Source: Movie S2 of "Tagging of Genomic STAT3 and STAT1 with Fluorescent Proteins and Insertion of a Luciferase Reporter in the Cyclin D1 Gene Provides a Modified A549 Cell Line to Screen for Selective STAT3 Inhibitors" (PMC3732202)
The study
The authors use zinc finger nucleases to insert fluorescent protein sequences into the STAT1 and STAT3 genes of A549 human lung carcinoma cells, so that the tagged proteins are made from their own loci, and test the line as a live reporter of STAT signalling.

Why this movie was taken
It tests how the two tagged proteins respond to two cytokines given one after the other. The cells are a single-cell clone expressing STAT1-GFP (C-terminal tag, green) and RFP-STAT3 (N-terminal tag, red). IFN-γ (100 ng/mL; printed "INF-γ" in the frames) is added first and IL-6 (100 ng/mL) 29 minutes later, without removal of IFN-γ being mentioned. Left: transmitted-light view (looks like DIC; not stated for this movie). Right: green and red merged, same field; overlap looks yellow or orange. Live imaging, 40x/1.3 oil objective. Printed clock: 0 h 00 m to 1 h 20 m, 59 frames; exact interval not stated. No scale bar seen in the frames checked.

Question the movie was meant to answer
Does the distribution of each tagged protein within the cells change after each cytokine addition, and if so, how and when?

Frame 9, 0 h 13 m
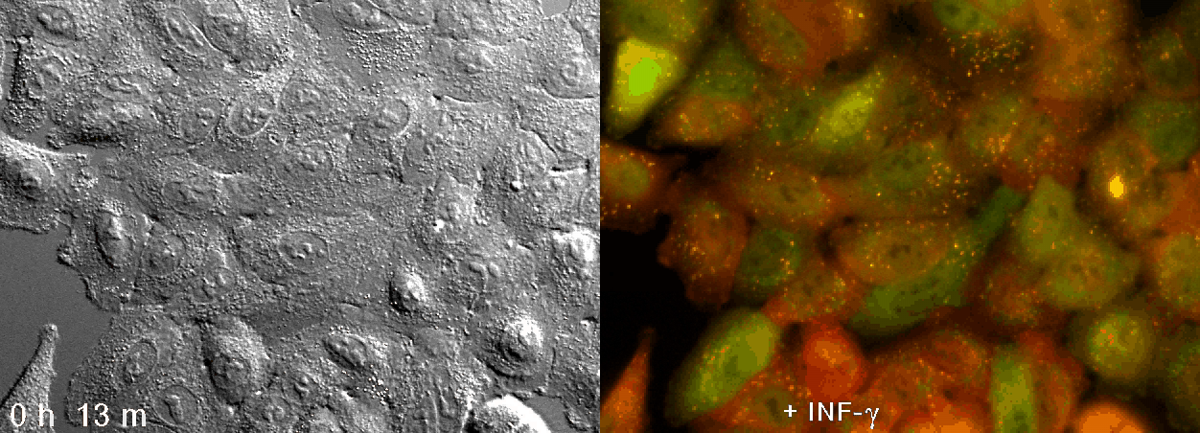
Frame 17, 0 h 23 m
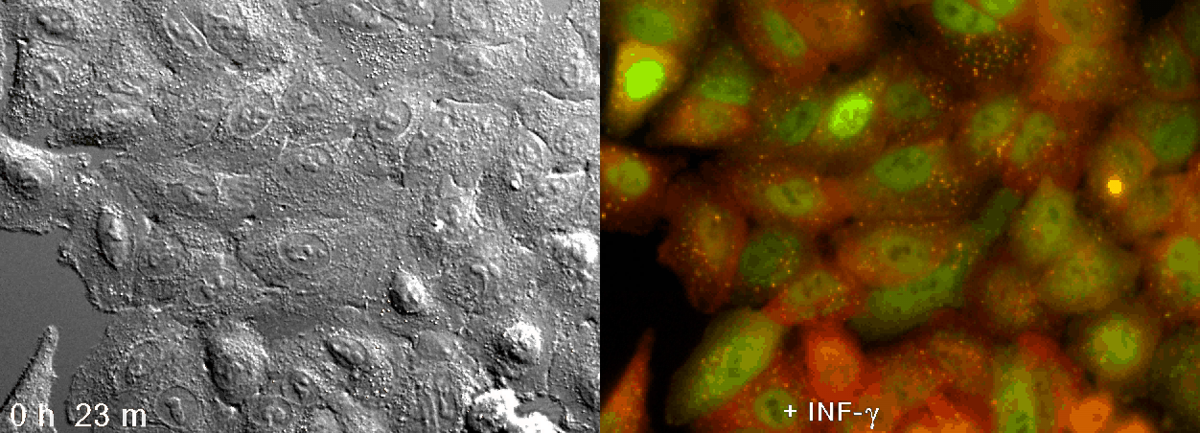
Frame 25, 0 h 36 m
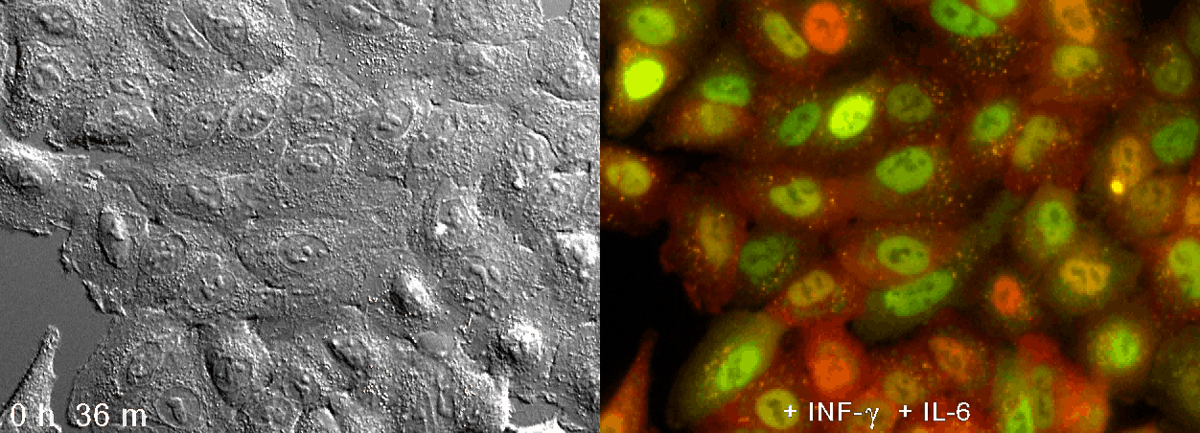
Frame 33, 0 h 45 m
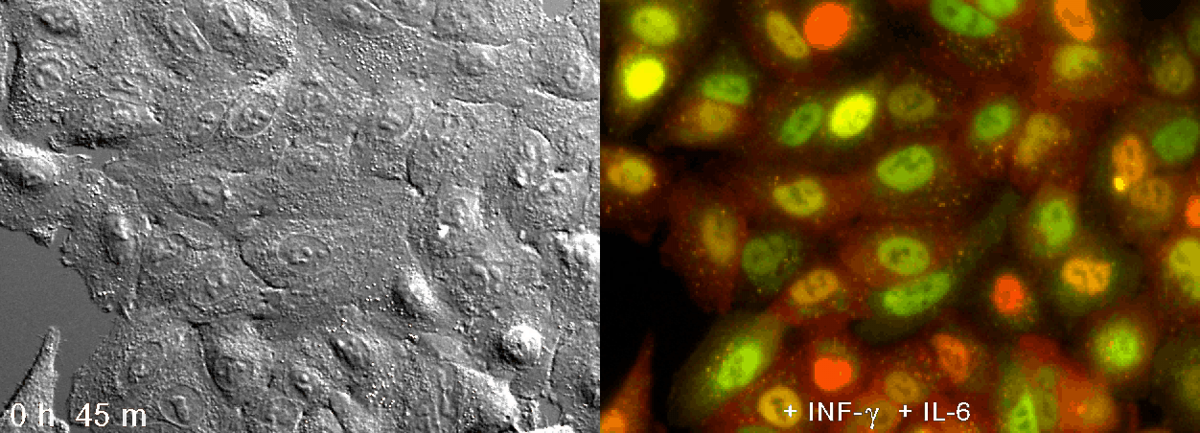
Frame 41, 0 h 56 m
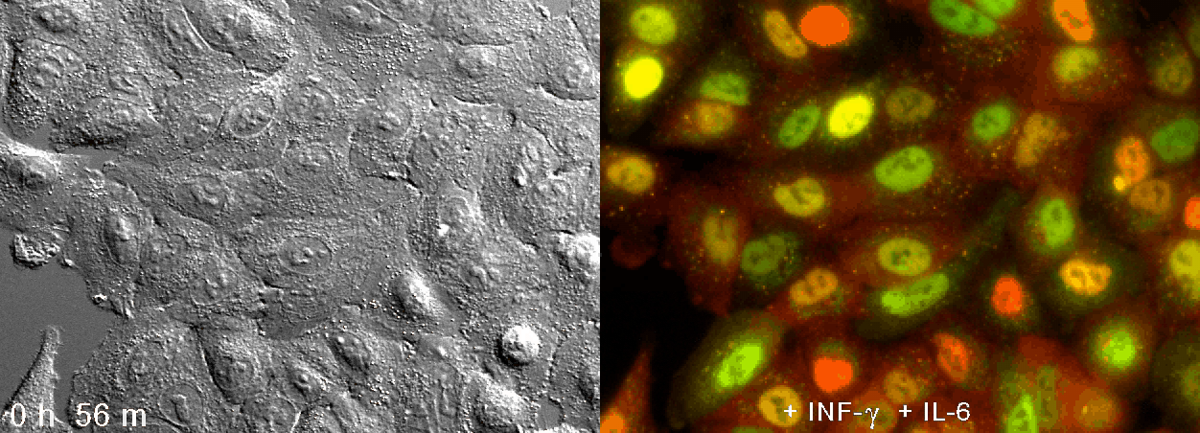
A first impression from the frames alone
Late STAT1 responders sharpen around IL-6 addition, raising the possibility that the second addition remixed IFN-γ. Frames: these nuclei differ only modestly from their cytoplasm at about 26-28 min, then stand out in the 33-36 min images, while early responders were already strongly nuclear. The companion movie in the notes shows IL-6 alone leaves STAT1 mainly cytoplasmic. Inference: IL-6 may boost STAT1 in cells already primed by IFN-γ. Alternatively, adding liquid may have stirred IFN-γ that was poorly mixed, which would give the same step without crosstalk. The mixing explanation is not in the notes and would affect the other sequential-addition movies. The longer imaging gap across the addition also exaggerates any step, and some rise is already visible at 28 min.

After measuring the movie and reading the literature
STAT1 jump at IL-6 addition mostly display
STAT1 seems to jump into the nuclei of slow-responding cells when IL-6 is added, but each fluorescence picture is shown twice, a five-minute gap is hidden and focus shifts just then, so most of the jump is probably the still-rising interferon response, and a small real speed-up in the slow cells cannot be assigned to IL-6, remixing or refocus.

No mock addition, gp130 blockade or constant-focus control exists for this movie, so the cause of any extra STAT1 rise at the IL-6 addition cannot be tested. What follows concerns one movie and 28 nuclei.

Cells given IFN-γ move STAT1 into the nucleus over tens of minutes, some early and some late. The first reader saw two late cells sharpen around the IL-6 addition and asked whether IL-6 helped, or whether new liquid stirred poorly mixed IFN-γ.

Both cells do sharpen: nucleus-to-cytoplasm STAT1 rises from 1.68 to 2.48 and from 1.53 to 2.04 between the images stamped 28 and 36 min. In linear ratio this is general: 24 of 28 nuclei lie above their earlier straight line.

Much of the suddenness is made by the movie. Fluorescence is refreshed only every second frame while the clock and transmitted-light panel advance; the frame stamped 32 min re-shows the 28-min fluorescence. The 33-min image is blurred and the 36-min image sharper than before the addition, and cytoplasm dims across that refocus while nuclei barely brighten. On a log scale the median slope is 0.039, 0.034 and 0.042 per min before, across and after the gap, and only 16 of 28 nuclei exceed log extrapolation.

Several measurements go the other way. Of the 14 latest responders, 11 exceed log extrapolation, the tip cell by more than at any other time. A smooth curve leaves a residual of about +0.07 at 36-38 min, above late jitter of 0.022, and in-plane blurring did not reproduce the lower ratios. At the matched time after IFN-γ, the reverse-order movie rises by about 0.18 rather than 0.69, although from another dish already nearer its plateau. A small real acceleration in late cells is therefore possible.

Its cause stays open. STAT3 bleed-through is excluded. The excess does not follow each cell's STAT3 response, and IL-6 alone did not bring STAT1 in, which disfavours simple boosting. The excess has no gradient across the field, but earlier response progress falls weakly from left to right, so mixing is neither supported nor excluded.

The paper states there is no cross-talk; Fig 5A shows this field only at 0, 24 and 76 min and no STAT1 curve is plotted for it. Accelerating, variable STAT1 import under IFN-γ alone is published.

Verdict: probably an ordinary IFN-γ rise presented as a step; boosting and remixing unproven. Practical caution: the printed clock does not date the fluorescence in alternate frames here, and Movie S3 shows the same pairing, Movie S1 does not.

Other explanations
A. IL-6 boosts STAT1 in IFN-γ-primed cells (about 0.17). For: 24 of 28 nuclei above the linear, and 11 of 14 late ones above the log, extrapolation; faint phospho-STAT1 band with IL-6 alone, read by eye; modelled enhancement by combined cytokines. Against: excess does not track each cell's STAT3 response (rho -0.16, 29 cells); IL-6 alone gave no lasting STAT1 entry (median 0.72-0.85 after). Missing tests: gp130 blockade, mock addition.
B. The second addition remixed IFN-γ (about 0.12). For: synchronous with the addition; median STAT1 only about 45% of its final rise at 28 min, against a fitted 7.6 min in the paper for simultaneous addition. Against: no gradient of excess across the field (28 cells, rho 0.05 in x, 0.13 in y), weak because the field is tiny compared with a dish; Movie S3 is also slower than the paper's fit without a second stir. But response progress at 28 min does fall with x (rho -0.40, p 0.036), a weak hint of uneven arrival or of cell differences. Missing test: mock addition.
C. RFP bleed-through or display-offset change (under 0.05): cell 18 red flat, background near 0.6.
Remainder: combinations or unknown.

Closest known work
Nearest: PMC3220678 (opened, passages): STAT1-YFP import in single HeLa cells after IFN-γ, with an accelerating phase, slowdown and wide cell-to-cell differences. Same: acceleration and late cells with IFN-γ alone. Differs: transfected STAT1, no second cytokine. Left as new: only an unproven acceleration at the IL-6 addition.
PMC3599299 (opened, passages): model in which combined IFN-γ and IL-6 raise active STAT1 and STAT3. Differs: simulated, simultaneous, hours.
PMC5079630 (opened, passages): IL-6 phosphorylates STAT1 but STAT2 blocks its nuclear import. Differs: U6A cells, no priming.
PMC6380568 (opened, passages): IL-11 before IFN-γ dampens STAT1. Opposite order and sign.
PMC8909292 (not opened; abstract): IL-6-induced STAT1 activity in liver cancer cells.

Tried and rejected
Red bleed-through: rejected. Global black-level change: background near 0.6, cell 18 red 102-106. In-plane blur as the whole cause: did not reproduce the lower ratios. Mixing front in the excess: no gradient, though 28-min progress falls weakly with x. Linear count of 28 of 29 replaced by 24 of 28 after removing duplicate images. First Movie S3 and S4 measurements had misplaced circles, discarded and repeated in a check. Sharpness explains little of the late jitter (r 0.42).

